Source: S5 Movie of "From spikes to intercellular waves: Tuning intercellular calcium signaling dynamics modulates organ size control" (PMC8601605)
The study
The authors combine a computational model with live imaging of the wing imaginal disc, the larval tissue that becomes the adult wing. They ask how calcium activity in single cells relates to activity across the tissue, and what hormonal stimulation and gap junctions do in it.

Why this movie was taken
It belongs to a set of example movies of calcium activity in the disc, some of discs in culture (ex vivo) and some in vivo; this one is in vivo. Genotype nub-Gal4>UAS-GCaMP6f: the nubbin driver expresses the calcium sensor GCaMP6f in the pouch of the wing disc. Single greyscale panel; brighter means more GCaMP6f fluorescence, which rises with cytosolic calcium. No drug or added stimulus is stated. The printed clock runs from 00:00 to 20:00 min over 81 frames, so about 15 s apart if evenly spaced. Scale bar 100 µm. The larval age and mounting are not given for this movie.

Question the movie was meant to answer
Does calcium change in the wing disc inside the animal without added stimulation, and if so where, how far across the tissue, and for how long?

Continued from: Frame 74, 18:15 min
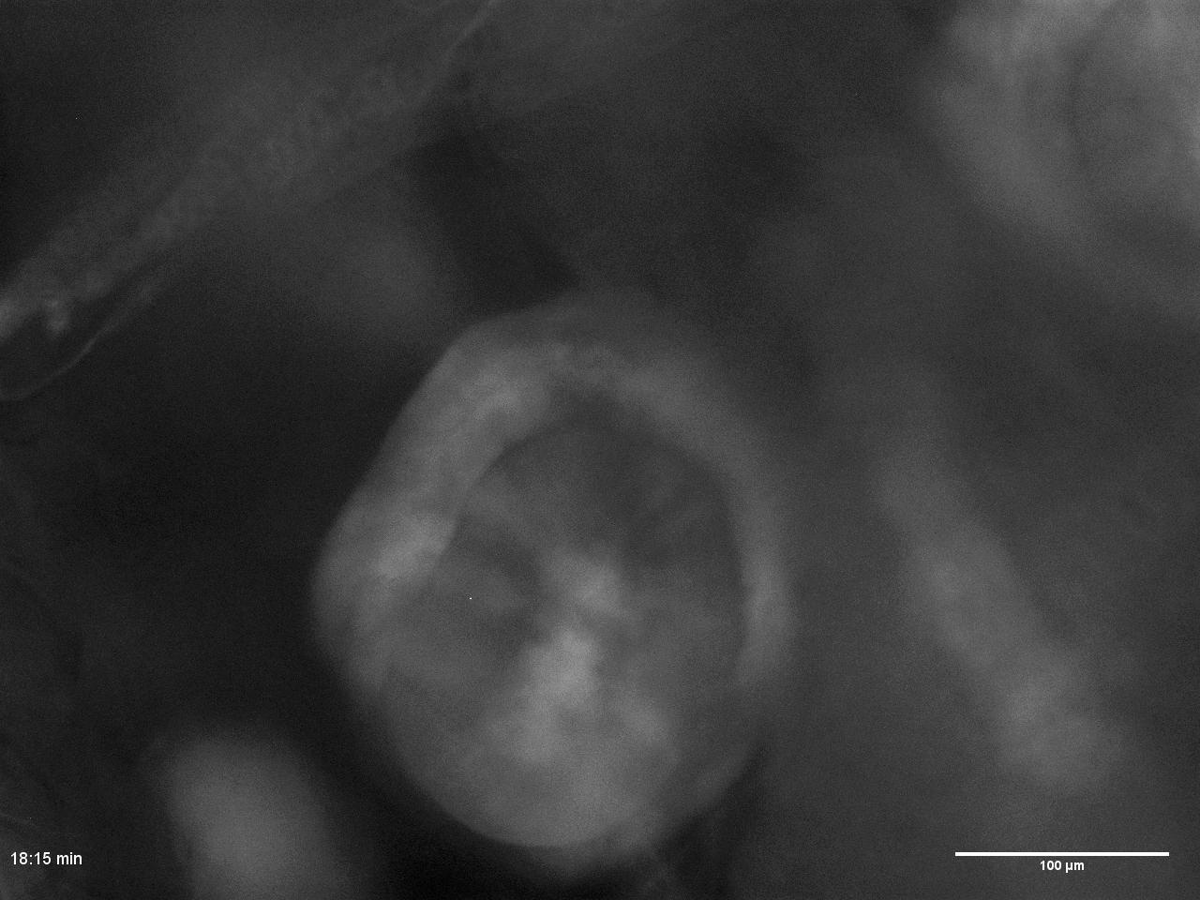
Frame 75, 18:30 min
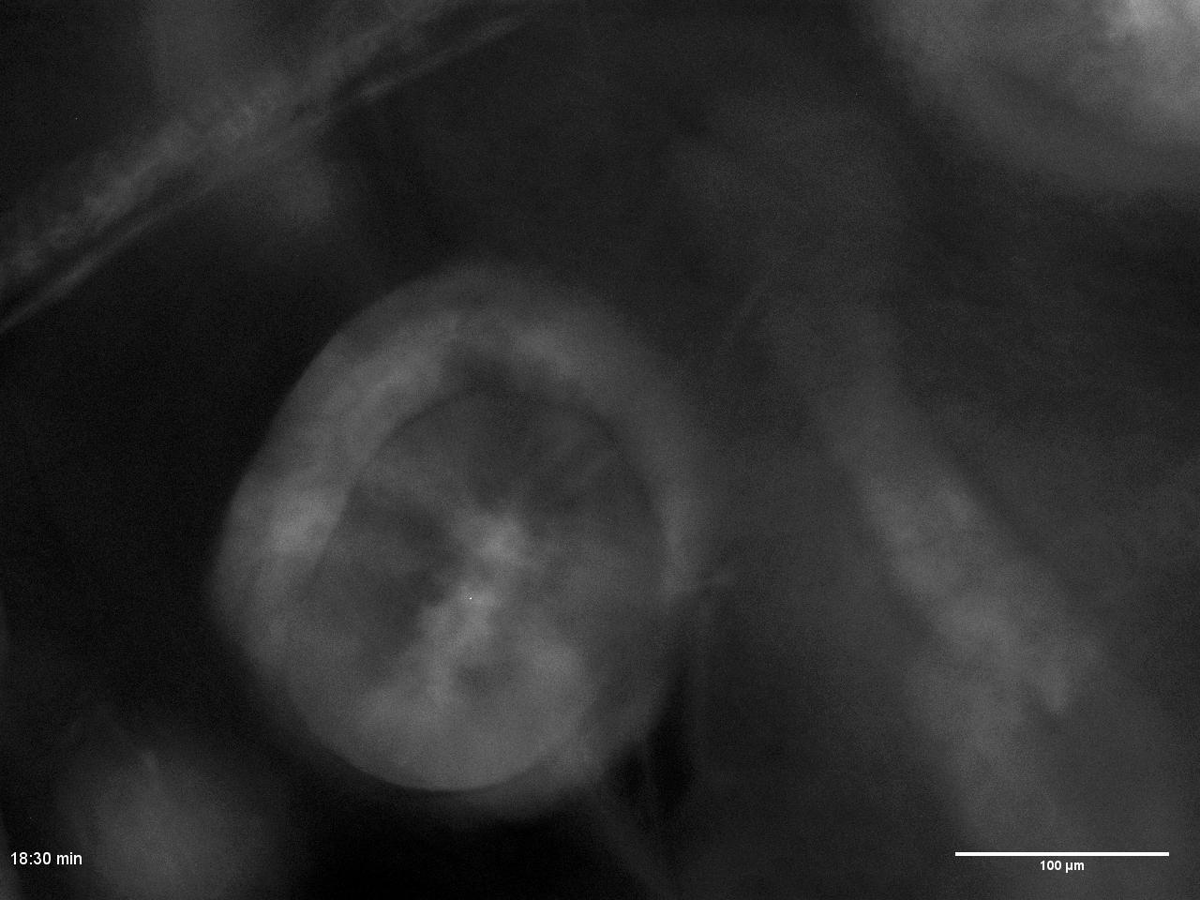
The pouch cells show no new spike and no spreading front; the larva has again carried the disc, by about 50 µm in 15 s. The lower central group becomes narrower and dimmer, and a small darker gap opens between it and its companion group. Those cells could be lowering their calcium, but the pouch margin sharpens at the same time and fine fibres come into view beside the disc, so a change in depth or tilt is the likelier cause.

The opposite flank's rim, which had grown clearer by 18:15, now dims with this move, again as a tilted fold would. The brightest stretch of the long flank and the upper central group keep their places relative to the margin, which fits lasting differences in sensor level, resting calcium or tissue thickness. Even repeated large displacements have not visibly triggered release that recruits gap-junction-coupled neighbours, though a flash shorter than the 15 s sampling could be missed.

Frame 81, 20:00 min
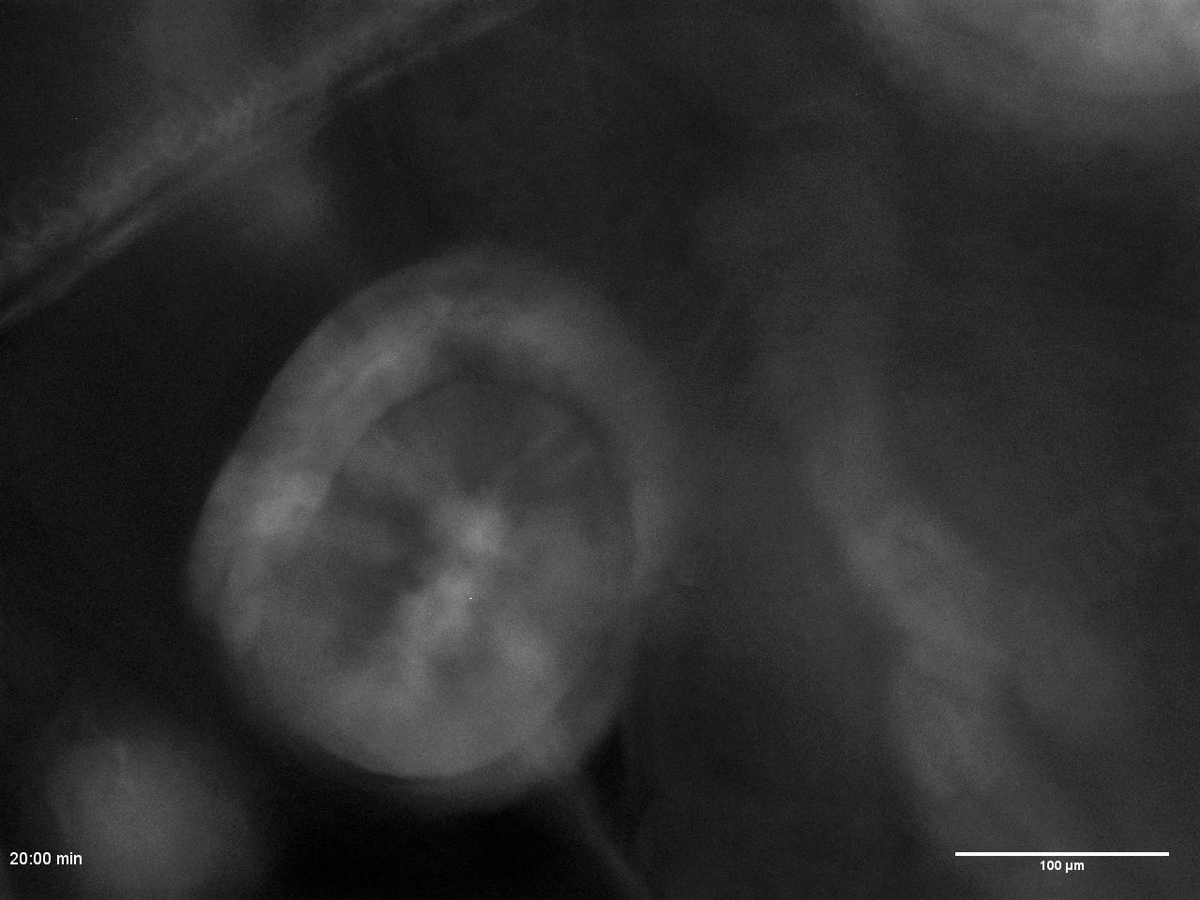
The pouch cells end the movie as they spent most of it, with no new GCaMP6f spike and no front crossing the sheet. The lower central group, which had dimmed by 18:30, is broader and grainier at 19:00-19:15 while the upper group narrows and dims. By 19:45-20:00 the upper group is compact and bright again, and the companion group is distinct. Calcium could have alternated between the groups, but the disc shifts by up to about 30 µm between frames and the earlier layout returns, so tilt or depth is likelier.

Over 20 minutes, the only convincing calcium event is the spike at 01:15-01:30, confined to one or a few cells and over in under a minute. Unstimulated cells in this animal therefore seem able to release calcium without recruiting gap-junction-coupled neighbours, probably because IP3 stays low across the sheet. One disc, wide-field blur and 15 s sampling leave faint or faster events undetected, and steadily raised calcium in the central groups is not excluded.

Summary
The wing pouch is a sheet of columnar cells joined by gap junctions. From other work, IP3 opens receptors on the endoplasmic reticulum, SERCA refills the store, and shared IP3 can turn one cell's release into a wave (PMC4980486). In this larva the sheet stayed mostly quiet for 20 minutes. One cell or a few cells beside the central patch probably raised calcium at 01:15, shone at more than twice the surrounding level at 01:30 and had returned to baseline by 01:45, with no visible response from their neighbours. No clear spike or travelling front followed. The two central groups of cells and the darker sectors between them kept their layout, probably reflecting lasting differences in sensor level, resting calcium or tissue thickness. The larva repeatedly carried the disc 30–65 µm, and most brightness changes, including the flank arcs at 06:15, 08:30 and 14:45, came with these moves, so tilt or depth explains them better. The arc's fading at 14:45–15:15 and brightening at 17:15–17:45 came while the disc hardly moved sideways, so a shared calcium change there is not excluded. The disc's rounder outline by 20:00 probably also reflects tilt rather than cell reshaping.

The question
The movie answers partly. Calcium probably does change without added stimulation: the spot at 01:15 and 01:30 arose beside the central patch, was about 6–8 µm across at half height, and lasted 15–45 s without spreading. It kept its place among the pouch cells, and was still absent at 02:30, when the disc lay within 6 µm of its 01:30 position, which supports a real spike, although one event cannot give a rate. No wave is recognisable in any frame, including the steadier stretches at 14:45–15:15 and 17:15–17:45. Blur, motion and 15 s sampling could hide faint or brief events. This disc cannot stand for all: in the same study's other in vivo movies, one pouch shows bright multicellular patches lasting over a minute and another a patch tens of micrometres wide lasting several minutes. Earlier in vivo imaging of wandering larvae likewise found confined spikes but no oscillatory waves in wing discs (PMC5317010). The movie does not test hormones or gap junctions.

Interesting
1. Large body movements triggered no visible wave in the pouch (17:15, 18:15). In other work, punching discs through the cuticle evoked slow waves in vivo, waves sometimes seemed to follow strong larval movements (PMC4980486), and release of compression evoked them in cultured discs (PMC12153901). Displacement here may strain the cells too little; I am moderately sure. Test: measure cell strain with a membrane marker while applying controlled compression in vivo.

2. The central groups and darker sectors form a lasting pattern, clearest at 10:45, 15:30 and 20:00. It might follow compartment boundaries and reflect regional resting calcium, but uneven driver activity or thickness could produce it. I am sure of the persistence and unsure of the cause. Test: express a ratiometric calcium sensor, or GCaMP6f with a calcium-insensitive protein, alongside boundary markers.

3. The spike at 01:15–01:30 recruited no visible neighbours. Low IP3 in the neighbours, limited coupling, or a stressed or dying cell could explain this; in cultured discs, reducing the IP3 receptor leaves brief bursts of about 44 s that never become waves (PMC4980486), which makes weak IP3 signalling attractive. I have low confidence in choosing among them. Test: fast confocal imaging with innexin or IP3-receptor knockdown and a caspase reporter.

